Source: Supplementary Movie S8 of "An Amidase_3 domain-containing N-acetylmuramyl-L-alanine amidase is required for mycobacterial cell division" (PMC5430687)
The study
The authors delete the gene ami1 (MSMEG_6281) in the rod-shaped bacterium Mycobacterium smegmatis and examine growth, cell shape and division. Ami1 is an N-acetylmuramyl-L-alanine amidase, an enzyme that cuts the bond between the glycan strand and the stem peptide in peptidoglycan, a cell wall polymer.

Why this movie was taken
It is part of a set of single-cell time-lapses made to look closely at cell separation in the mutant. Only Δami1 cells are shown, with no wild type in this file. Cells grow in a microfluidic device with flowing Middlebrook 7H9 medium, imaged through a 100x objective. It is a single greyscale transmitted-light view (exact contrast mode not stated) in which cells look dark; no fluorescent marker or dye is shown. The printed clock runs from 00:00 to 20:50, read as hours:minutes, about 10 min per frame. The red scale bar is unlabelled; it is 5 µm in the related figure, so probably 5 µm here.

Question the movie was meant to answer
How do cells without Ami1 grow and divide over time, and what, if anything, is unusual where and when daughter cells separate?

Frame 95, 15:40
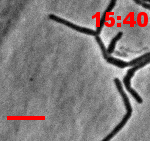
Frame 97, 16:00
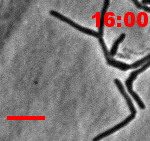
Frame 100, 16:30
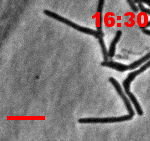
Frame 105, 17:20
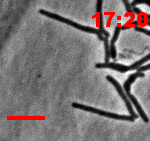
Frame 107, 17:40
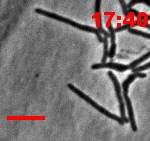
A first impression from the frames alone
Later joints repeatedly form where old thick wall meets new slender outgrowth. Seen: four separate joints break at a step in width between a thick founder-derived segment and a thin segment grown during the movie. They are the joint past the bend (about 13:40), the middle body and first arm (15:40, knob by 16:20), the bent sister and second arm (17:10) and the short sister's kink (17:50-18:50). The thick segments keep their width for hours, so the boundary acts as a natural old/new wall mark. Established: mycobacteria insert wall near the poles, and in other work division sites have been linked to pre-existing surface troughs. Inference: the mechanical or curvature step at the old/new boundary may attract septa or be where stress breaks the wall first. The main null is geometric: if a compartment grows from one end until it doubles, mid-cell lands on that boundary by itself.

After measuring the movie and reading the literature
Splits lie near width steps; cause untested
In one family of bacteria lacking the wall-cutting enzyme Ami1, four of four named splits fall near a step between thick old and thin new wall, but two of the four are clearly on the thin side, others form with no clear step, and ordinary division near mid-cell accounts for some splits but not all.

Untested first: septum timing, old-wall labelling, wild-type comparison and a chance expectation. These files cannot supply the first three and the fourth was not run, so no cause is shown.

Mycobacteria lengthen at their tips, so starting wall stays as a fixed block while arms grow from it. Here the block is visibly thicker at the kink (6.5-6.8 px) than the arm (4.5-4.8 px) well before the split. The reader proposed that later splits seek this step.

All four named splits exist in one lineage, and 4 of 4 lie within about 8 px of a step. Only 2 of 4 are close to it. The joint past the bend is 3.5-5.5 px outside, in thin wall; the second-arm joint is 6-8 px outside, with a local width difference of just 0.4 px. The first-arm and short-sister joints are within about 3 px.

Movie S9 is the same microcolony, shifted to show the right side and ending in membrane dye. It adds whole-cell lengths but is no replicate, and its clock differs 1.5-fold.

Mid-cell division fits part of the data. The bend joint is at 0.43-0.48 of cell length, the second-arm joint at 0.43-0.455, and the first founder joint at 0.44-0.49. The short sister's boundary passes 0.49, but several frames before it splits. Three joints do not fit at the time of splitting: first arm 0.27-0.31 of the visible chain, second founder joint about 0.35-0.38, upper sister 0.26-0.39. Earlier septa would rescue them, but none was seen.

Necks fit some of these. The upper sister breaks at a neck traceable from frame 25. The bend neck appears about 18 frames early, though it faded before deepening. Against this, the second founder joint shows no earlier neck, and another trough did not split.

A step is not necessary: the second founder joint forms in thick wall, and two cells kink where width differs little, though no septum was seen at those kinks. Dye bands occur at steps and in thin wall.

The passages and figures I opened (Fig 6, Fig S8) do not discuss this; Figs 2-5 and S6-S7 were not opened. Mid-cell placement with unequal later growth is published (PMC3438161), as are inherited surface troughs as landmarks (PMC6978421). What is new is a small description in one mutant lineage. Pulse-labelled old wall with FtsZ, scored against mid-cell, neck and label edge in mutant and wild type, would decide.

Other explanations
1. Pre-existing necks choose the site (about 25%, can act together with mid-cell). For: the upper-sister neck stays 11.5-16.5 px from the first joint from f25 to its break, though off-centre by then; neck A is visible from about f57-60, some 18 frames before f78; necks at B and D are visible by f74-80, but these are simply the bases of new outgrowths. Against: second founder joint has no visible neck before f60; a trough 4-5 px above the kink persisted to f64 without splitting; neck A faded before deepening; C cannot be followed before f98.
2. The old/new step itself attracts septa or is where stress breaks wall (about 12%). For: 4 of 4 named joints near a step, and FM4-64 bands at both ends of the thick body. Against: A and C are 3.5-8 px outside it; the second founder joint lies in all-thick wall and two kinks in thin wall; joints were chosen after the fact; no chance expectation was computed.
3. Optical artefact of halo, kink or overlap (about 5%). Against: step A persists over many frames and is visible in S9. For: side-by-side arms gave false widths of 8 px or more, and C's local step is only 0.4 px.

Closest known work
PMC3438161 (opened): nearest. M. smegmatis septum placed accurately at mid-cell, final asymmetry from unequal tip growth. Same: A, C, first joint near mid-cell. Differs: not the Ami1 mutant, no width step.
PMC6978421 (opened): AFM troughs and scars are immobile marks inherited by daughters, and wall age varies within a cell. It cites Eskandarian 2017, 'Division site selection linked to inherited cell surface wave troughs in mycobacteria', which I did not find or open and know by title and recall only. Same: fixed necks. Differs: AFM, no mutant, no width step.
PMC4999543 (not opened, abstract seen): fast mechanical daughter separation in Actinobacteria.
PMC6231781 (not opened, abstract seen): ageing wall needs L,D-crosslinks for shape.
PMC5430687 (opened): source.
Left as new: only a description, in one mutant lineage, of four splits beside old/new width steps.

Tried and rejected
S9 as a repeat: rejected, same cell. S8 alone for whole-cell fractions of B and C: rejected, arms leave the frame. The trough 4-5 px above the kink as origin of the second founder joint: rejected. Widths where arms lie side by side: rejected as overlap. Left-cell trace at f109: rejected, it left the cell. My earlier single reading that mid-cell geometry explains most joints was lowered, because three joints are off-centre. Steps in S1 and S2: not measured. Random-position null: not run.

